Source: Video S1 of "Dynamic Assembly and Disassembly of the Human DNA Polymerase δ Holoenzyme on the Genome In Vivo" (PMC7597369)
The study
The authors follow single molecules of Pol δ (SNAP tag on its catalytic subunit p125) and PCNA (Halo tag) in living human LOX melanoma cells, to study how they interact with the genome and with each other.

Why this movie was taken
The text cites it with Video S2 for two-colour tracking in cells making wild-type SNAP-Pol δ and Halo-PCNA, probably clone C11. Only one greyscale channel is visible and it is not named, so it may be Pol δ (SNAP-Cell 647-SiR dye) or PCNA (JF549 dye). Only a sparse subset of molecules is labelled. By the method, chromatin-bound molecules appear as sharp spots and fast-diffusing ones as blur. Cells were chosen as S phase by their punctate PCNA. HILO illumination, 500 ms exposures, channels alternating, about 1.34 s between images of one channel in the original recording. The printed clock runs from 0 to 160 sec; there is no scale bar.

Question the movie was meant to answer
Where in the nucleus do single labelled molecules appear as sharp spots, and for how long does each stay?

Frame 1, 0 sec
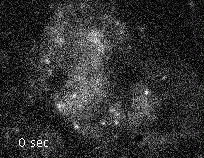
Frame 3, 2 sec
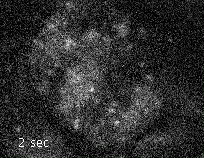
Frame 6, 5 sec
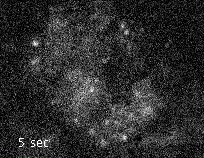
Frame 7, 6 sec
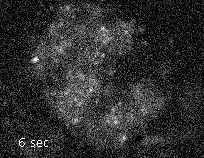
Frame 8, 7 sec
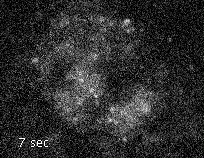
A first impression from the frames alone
The lower-margin hot site reappears beside its old position after most of the movie has passed. Seen: the site is used repeatedly from 0 to about 46 sec. Compact or soft signal also appears in its neighbourhood at 69, 87 and 96 sec, and a well-defined stay at 132 to 143 sec lies close to the outer spot of 31 to 37 sec. Inference: the neighbourhood may stay competent for binding for over two minutes, so one blinking molecule is a less likely cause of all the visits. The later signals are not all at exactly the same place.

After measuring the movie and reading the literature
Late spot near a fading focus, not revisits
In this one nucleus, the apparent repeated early visits at the lower edge are mostly one fading spot that stays present but hovers at the limit of visibility, and a separate 11-12 second late spot returns close to an old position about as often as chance and nuclear motion allow.

Not testable here: fixed-cell blinking, drift correction to 2 px, and channel registration. All counts concern one nucleus.

The lower margin does show bright signal early, soft signal in the middle and a crisp spot late. These are not repeated uses of one site.

The early "hot site" is a persistent object. At (116,122) px it appears in every nine-frame average to about frame 90, creeping upward 3 px and fading. A spot is called in only 21 of 48 early frames, which looks like visits. But in the 27 frames without a call the site still averages 49.8 against 7.8±8.1 in matched haze, and none of 150 control points is as bright; the longest gap, ten frames, is equally bright. True departures would leave those frames dark. A constant emitter implanted in equal haze produces 7.0±2.3 false visits; haze alone gives 0.16. Two results go the other way: that ten-frame gap is longer than random flicker predicts (P=0.026), so brightness may vary, and the simulation detected 25% rather than 44%. The object's averaged image is broader than the late molecule; a replication focus with several labels is plausible but untested.

The late stay is real: 11 of 11 frames, 134-144, switching on in one frame. Its 11-12 s duration is ordinary for long Pol δ binding (13.7 s). It lies 8 px from the inner object and 1.9 px from the mean of the outer spot of frames 32-38, which itself wandered 5 px. Between them the window is at control level. The 69 and 87 s signals belong to the inner object, and the 94-96 s signals lie elsewhere.

Is that return special? For gaps over 90 frames, 1 of 16 late tracks returns within 2 px, with 0.19 expected from haze (P=0.17) and 0.51 from local track density (P=0.40). Against my reading, returns after more than 20 frames are in excess under the haze null (4 of 16 within 2.5 px, P=0.005), though not under the density null (P=0.08), and S2-S4 show excess returns. So rebinding may occur in these cells generally; this pair does not demonstrate it. Nearby long-lived spots drift 2-4 px over 20-60 frames, so site identity over 100 s cannot be decided. S2 shows no partner during the late stay.

The idea is the paper's own: Pol δ hubs revisited at intervals including 160-230 s, with an argument against blinking. This is at best one weak example.

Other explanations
(1) A site competent for rebinding for about 95 s: about 15%. For: 1.9 px is about 160 nm if the file is native 84 nm/px (unverified), near hub scale; movie-wide excess of returns after more than 20 frames under the haze null (above) and in a check. Against: this return has a gap of about 95 frames, and at gaps over 90 only 1 of 16 late tracks returns within 2 px, 0.19 expected from haze (P=0.17) or 0.51 from local track density (P=0.40). With the density null the 20-frame excess is not significant either (4 of 16 against 1.7, P=0.08). The stricter detector finds 1 pair in 41 tracks (0.2 expected, P=0.2). The outer spot itself moves about 5 px.
(2) One blinking molecule across 37-132 s: about 5%. It needs about 95 s dark, with mean SiR bleach time 99.3 s. Argued, not tested.
(3) Noise or camera artefact: rejected for the late stay (one negative peak beyond 4.5 in the movie). The dust mark at (137,138) is elsewhere.
(4) Inner object drifting to the late position: unlikely; it moved upward, away, and was at control level by frames 118-135.

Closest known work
Nearest: PMC7597369 (source, opened). Same cells and method; pooled hubs of at least 3 events in 168 nm, revisited after gaps up to 160-230 s. Here: two stays about 2 px apart, below the hub threshold. Nothing is left as new biology; what is added is only a caution that in this movie a persistent object at threshold mimics revisiting.
PMC4725372 (opened, passages): slow PCNA in HeLa replication foci, confinement radius about 110 nm; makes a focus plausible, does not follow revisits.
PMC10617993 (search opening only): chromatin mobility falls in S phase.
PMC7873255, PMC4095940 (search only): binding and search of other nuclear proteins; no direct match seen.

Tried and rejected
Phase-correlation drift failed. Replaced by long-track displacement: S2 rms 2.2 px at lag 20 frames (28 tracks), 2.65 at 30 (21), 4.0 at 60 (6), 2.0 at 80 (2); nearby tracks moved 0.6-6 px in differing directions; includes linking error. So the site's motion over 100 s is poorly known.
Recurrence depends on threshold and null: loose detector, gap over 60, 2 px, 5 against 0.9-1.3 (P up to 0.01), none at 5 px; matched late-track test; strict detector null in S1.
My first report relied on the size of frame-to-frame scatter (sd 19 against 17 in haze). That is weak: the late spot on darker haze has sd 12.6. It is replaced by the undetected-frame test.
Channel identity (S1 probably Pol δ) rests on the order of the text, not a label.

